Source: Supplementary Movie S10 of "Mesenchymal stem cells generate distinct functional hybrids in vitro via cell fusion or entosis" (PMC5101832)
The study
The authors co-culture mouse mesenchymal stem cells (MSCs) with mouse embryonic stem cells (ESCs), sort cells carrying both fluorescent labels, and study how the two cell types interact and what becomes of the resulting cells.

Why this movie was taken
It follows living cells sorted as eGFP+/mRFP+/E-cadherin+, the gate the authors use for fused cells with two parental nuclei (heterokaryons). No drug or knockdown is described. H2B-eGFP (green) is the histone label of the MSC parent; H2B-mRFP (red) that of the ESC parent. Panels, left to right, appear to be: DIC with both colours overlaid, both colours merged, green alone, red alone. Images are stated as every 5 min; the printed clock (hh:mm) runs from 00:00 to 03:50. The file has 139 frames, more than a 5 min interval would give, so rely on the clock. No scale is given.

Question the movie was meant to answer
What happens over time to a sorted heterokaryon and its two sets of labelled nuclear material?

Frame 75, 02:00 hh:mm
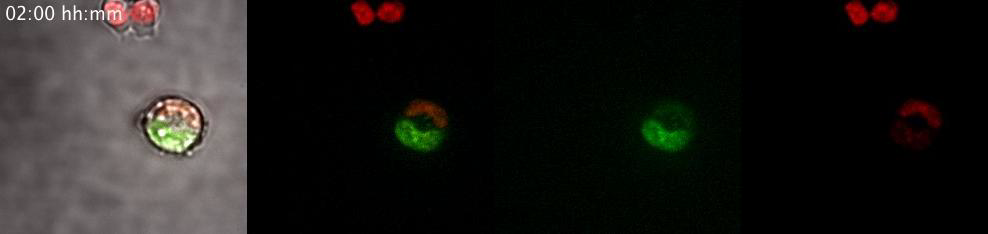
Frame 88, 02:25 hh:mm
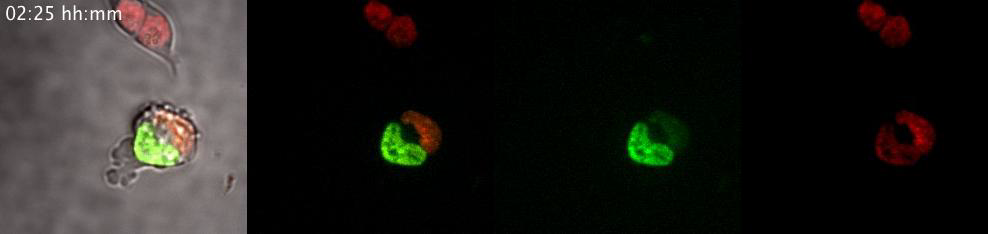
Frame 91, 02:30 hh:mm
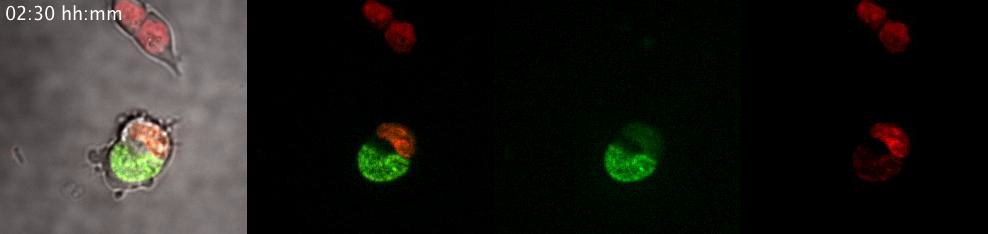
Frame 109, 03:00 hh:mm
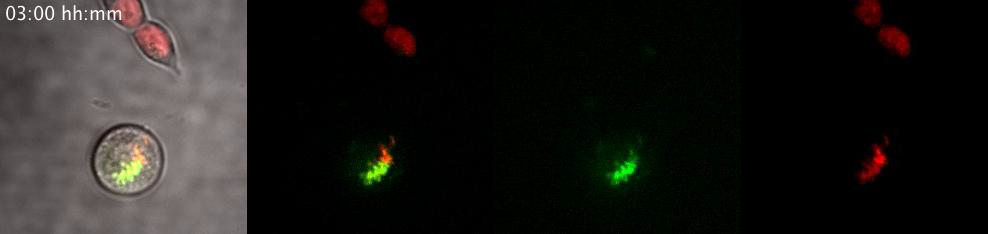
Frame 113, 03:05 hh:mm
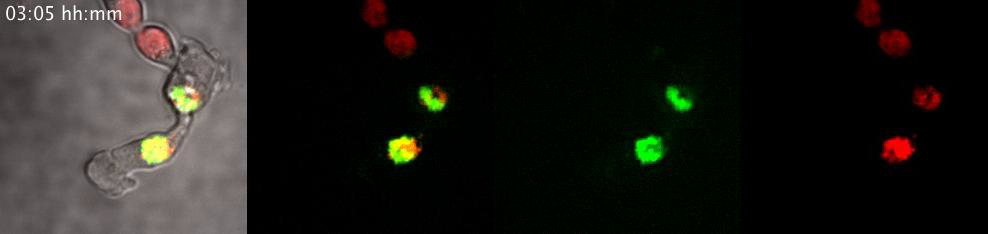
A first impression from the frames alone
The heterokaryon's mitosis lasts far more images than the neighbour's. Seen: the neighbour goes from no obvious condensation (frame 60) through clumps (64) to anaphase (68), so at most about 8 images. The heterokaryon has compact chromosomes by frame 99 and still a plate at frame 111, at least 12 images, with division evident by 113. Both cells share the same frames, so the comparison survives the unreliable clock. Known: unattached kinetochores and extra centrosomes hold cells in prometaphase through the spindle checkpoint. Inference: joining two chromosome sets, perhaps with two centrosome complements, delays anaphase. A single neighbour is a thin control.

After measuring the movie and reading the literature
A fused cell divides slowly beside its neighbour
One cell made by fusing an embryonic and a mesenchymal stem cell took about three times as many images to reach chromosome separation as the one unfused cell dividing nearby, but the only other dividing fused cell examined took about half as many images as the first, so the films do not show that fusion causes a delay.

The cause cannot be tested on these files, and the only available repeat does not support a consistent long delay. No movie marks kinetochores, centrosomes or the checkpoint, and no unfused MSC or tetraploid control is available. Of 2 dividing heterokaryons examined, one (S10) takes about 15 frames from envelope breakdown to anaphase and the other (S11) 7-8.

The observation itself is real for one heterokaryon and one neighbour. The red-only neighbour passes from a condensing crescent (60-63) through scattered chromosomes (64) to a plate (67) and anaphase (68), 4-5 frames. The heterokaryon shows prophase texture from about 92, loses its nuclear outlines at 97, holds an irregular two-colour plate at 99-111, starts anaphase at 112 and has separate daughters at 113. Area and variation agree; a cytoplasmic-haze test did not add support. No frame is duplicated and labels advance regularly.

Absolute time is less sure. The printed clock implies 1.7 min per image; the legend says 5 min. Early anaphase to separate daughters takes one image, and S11, labelled at 5 min per frame, runs at a similar pace per frame. I infer that the S10 clock under-counts time about threefold, giving roughly 20-25 against 75 min. The ratio does not depend on this.

Late alignment is the leading, inferred cause in this cell. The two labels sit as adjacent blocks, red lies off the plate by eye at 103 and 107-111, and red trails at 112. Against it, segmentation separates red pieces only at 107 and 111 before anaphase, anaphase began without their alignment, and S11 takes 7-8 frames, with uncertain onset because its chromatin is dim. One engulfed, unfused ESC in S6 also seems condensed for about an hour, so stress may be enough. The MSC parent may simply divide more slowly.

The paper uses these films to show that synkaryons arise through division; Fig. 5a shows the S11 rounded phase but duration is neither measured nor discussed. In the nearest opened paper, stable tetraploidy alone did not lengthen HAP1 mitosis (30 against 34 min), whereas chromosome misalignment under CENP-E inhibition did. I found no report timing the first mitosis of ESC-MSC heterokaryons. What remains is a single-cell anecdote of an expected kind, worth timing in the roughly 11 mitotic heterokaryons read from Fig. 5b with unfused controls.

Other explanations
1. Ordinary cell-to-cell spread or parental type: the neighbour is ESC-like and the heterokaryon half MSC, whose mitosis may be longer. For: no unfused MSC control; S11 is far shorter than S10. Against: the gap in S10 is large. About 30%.
2. Light damage or stress after sorting: For: 28 of 55 heterokaryons died (bar read from Fig. 5b); the engulfed S6 ESC also takes long; the cell blebs before rounding. Against: the neighbour had the same imaging and divided quickly, though earlier in the film. About 15%.
3. Extra centrosomes with a transient multipolar spindle: cannot be seen; plate irregular, division bipolar. About 8%.
4. Extra chromosome number alone: established tetraploid HAP1 cells take 30 min versus 34 min for diploids. About 5%.
5. Duplicated or uneven frames: no duplicates and regular labels. About 2%.

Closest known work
Nearest, opened: PMC10257419: co-cultured H2B-labelled diploid and tetraploid HAP1 cells, breakdown to anaphase 34 and 30 min untreated; CENP-E inhibition gives 197 and 713 min with misaligned polar chromosomes. Same: the measure and the misalignment logic. Differs: stable tetraploids of one cell line, not a first mitosis after fusing two cell types. What is left as new: only a duration in one ESC-MSC heterokaryon beside one neighbour.
PMC4808040 (opened): tetraploid HCT116 mitosis 45.8 min, 32.8 min after MPS1 depletion; no heterokaryons.
PMC3208627 (opened): live H2B imaging of binucleate cells and centrosome clustering; no timing in passages read.
PMC9959281 (opened): review of tetraploid attachment defects and extra centrosomes.
PMC11287020 (opened): centrosome clustering after genome doubling; no timing values in passages read.
PMC7084716 (opened; only references matched): review of heterokaryon-to-synkaryon transition, cites the source paper.
PMC2278370 (opened): ESC fusion assay; no match for mitosis terms.
PMC5575289 (not opened; abstract): first mouse embryonic M-phase prolonged by delayed APC/C activation.
From memory, untested: reports that extra centrosomes or chromosomes prolong mitosis in human cells.

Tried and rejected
Repeated or spliced frames as cause: rejected. Staging by brightness alone: rejected, brightness drifts with focus. Cytoplasmic green haze as a breakdown marker: uninformative. Automatic detection of detached red pieces: only 107, 111 and 112, weaker than the visual impression. Spindle polarity from H2B: not resolvable. Freely dividing unfused cells in five other movies: none found in sampled frames; S6 is an engulfed cell at 13 min spacing. A published duration for unfused mouse ESC mitosis: not found.

